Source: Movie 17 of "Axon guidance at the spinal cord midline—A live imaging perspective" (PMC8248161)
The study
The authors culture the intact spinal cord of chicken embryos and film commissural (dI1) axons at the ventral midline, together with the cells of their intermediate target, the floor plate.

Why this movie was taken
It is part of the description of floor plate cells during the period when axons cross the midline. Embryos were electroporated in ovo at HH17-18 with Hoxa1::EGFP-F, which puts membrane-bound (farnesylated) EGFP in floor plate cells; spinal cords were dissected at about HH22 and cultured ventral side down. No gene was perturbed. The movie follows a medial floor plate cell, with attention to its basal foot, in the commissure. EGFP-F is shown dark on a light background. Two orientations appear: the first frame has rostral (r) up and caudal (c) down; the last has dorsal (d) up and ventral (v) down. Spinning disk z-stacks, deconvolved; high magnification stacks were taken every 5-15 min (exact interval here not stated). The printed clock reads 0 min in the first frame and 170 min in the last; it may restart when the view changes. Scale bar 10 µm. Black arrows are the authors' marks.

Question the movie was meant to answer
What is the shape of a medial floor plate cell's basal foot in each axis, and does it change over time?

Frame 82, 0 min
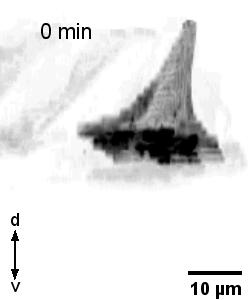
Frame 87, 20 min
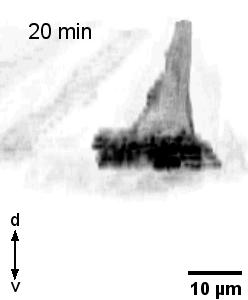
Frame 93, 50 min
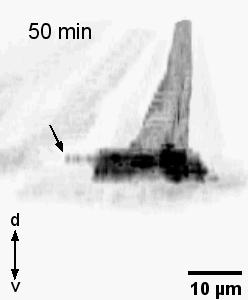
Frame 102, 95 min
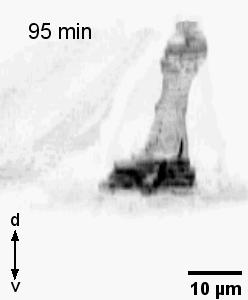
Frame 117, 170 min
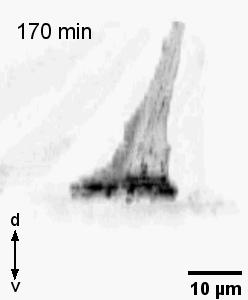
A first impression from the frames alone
A swelling enters the process from the dorsal side and travels down to the basal foot. Seen: the upper process bows from about 80 min and roughly doubles to about 8 µm wide by 95 min. Its widest point then descends, and a dense flank patch reaches the foot at about 130-135 min (roughly 0.4-0.5 µm/min). Neighbouring feet sink only about 1 µm meanwhile, so drift does not explain it. Known: pseudostratified cells can move nuclei along the apicobasal axis, but the background describes no travelling bulge in floor plate cells. Inference: it could be a nucleus that entered and deformed or turned back, a packet of membrane or cytoplasm, or a buckling wave. The late flattening favours membrane or cytoplasm. The broad swelling and the later flank patch may also be two structures.

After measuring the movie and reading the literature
A bulge slides down a floor plate cell
In one filmed floor plate cell of the chick spinal cord, a bulge about 8 µm wide appeared high on the stalk and slid at least 6 µm toward the base while flattening out, but one membrane label in one cell cannot tell whether a nucleus, a passing neighbour or the cell's own membrane caused it.

What caused this event cannot be tested here: there is no nuclear label, no volume marker and no original z-stack, and it was seen once, in one cell (1 of 1 bright medial cell). It did not clearly recur in the only other testable live movie (0 of 1).

Floor plate cells span the ventral spinal cord, each with a process ending in a foot among the crossing axons. The first reader saw a swelling travel down the process of the bright cell to its foot.

The moving swelling is real. Between 80 and 95 min the upper process widens by 4 µm to about 8 µm. From 95 to 105 min its widest point descends by every measure: 5.7 µm against a fixed baseline, 6.6 µm against a moving one. Later they disagree. Width against the fixed baseline stalls and fades; against the moving baseline it goes on to 8.7 µm, and membrane density to 12.5 µm by 120 min, giving 0.43-0.52 µm/min. A ridge search scores 2.37 here and at most 0.34 at the quiet times before 40 and after 125 min. A neighbouring foot is still from 80 to 105 min, so drift is not the cause. The event also appears from below as a round, sharp-rimmed outline.

Three parts of the reading fail or weaken. Entry from the dorsal side is not shown: the visible upper process widens all at once and side-view area stays nearly constant while width shifts up and back. The flank patch is not specific: a similar one at 5-40 min drifts dorsally, and the link between swelling and patch falls to noise at 105 min. The density peak stalls about 9 µm above the foot, so arrival is by eye.

For the cause I prefer, at only 35%, a process bending around a rounded unlabelled neighbour. At 95 min the side view shows a shelf 2 µm thick, and the basal view a C-shape and then a disc. Dim cells outline empty round spaces, and Fig. 11j shows processes curving around nuclei above the feet. The cell's own membrane or cytoplasm is nearly as likely (30%), and the conserved area favours it equally. Its own nucleus is less likely, because the swelling flattens and no body remains or is seen returning.

The paper's figure shows this cell only at 40-55 min, and my keyword searches found no mention. The nearest opened paper describes local widening by moving nuclei in lung epithelium. What is left as new is one live, unexplained example in the floor plate, best treated as a lead.

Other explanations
All are untested for cause.
1) The cell's own membrane or cytoplasm moving as a bulge, or a lateral lamella sliding down (about 30%). For: conserved side-view area, flattening, ruffled caudal edge at 105-115 min. Against: no cytosolic or actin marker; projected area is not volume.
2) The cell's own nucleus entering and turning back (about 15%). For: size about 8 x 7 x 5-6 µm, round outline; nuclei widen cells locally. Against: it flattens within 10-20 min, no body remains or is seen returning, and the strongest membrane band is a 2 µm shelf rather than a closed shell.
3) A flat process twisting, kinking or buckling (about 15%). For: rostral-to-caudal swing; area conserved only in projection. Against simple rotation: both orthogonal views are wide together at 95 min (7.9 µm in side view; 7.2 µm caudal reach). A moving kink remains possible and shades into the best guess.
4) Drift, stack edge, bleach correction, deconvolution or splicing (about 5%). Against: neighbour still at 80-105 min, at least 8 frames, agreement of two views, no jump in frame differences.
Foot shortening (22.3 to 16.2 µm, 60-80 min) precedes the swelling; n = 1, causal link untested.

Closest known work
NEAREST, opened: PMC8570695. In pseudostratified mouse lung epithelium nuclei widen cells locally, so cross-section and neighbour contacts change as nuclei move. Same kind of shape change; different tissue. Left as new: one live example of a descending widening in a chick floor plate process, with its cause unknown.
Opened: PMC4309187, review of interkinetic nuclear migration, including passive basalward movement driven by other nuclei; no deformation of a neighbour's basal process in the passages read.
Opened: PMC2791877, zebrafish retinal nuclear motion, mostly stochastic; nuclei rather than membrane.
Opened: PMC7775108, chick floor plate basal processes are ramified pillars flattened left-right; same morphology, no moving bulge in the passages read.
Opened: PMC8995095, lamellipodia-like lateral protrusions in live chick neuroepithelium, but at apical endfeet.
Abstract only: PMC8806189, Müller glia lateral process motility.
Abstract only: PMC6773814, low proliferation in the floor plate, which makes ordinary interkinetic movement of this cell's nucleus less expected.

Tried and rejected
Drift as the cause (neighbour foot still at 80-105 min). Noise (ridge search). Pure rotation of a sheet (both views wide together). Flank patch as proof of delivery (similar patch at 5-40 min drifts the other way). Movie 18 upper-edge kymograph: no clear travelling ridge. Strict-threshold width after about 120 min is unreliable because the top dims, so a lower threshold was used. Neighbour centroid failed at 160 and 170 min and is not used. Not run: descent of dim neighbours' outlines (too faint for the method used).

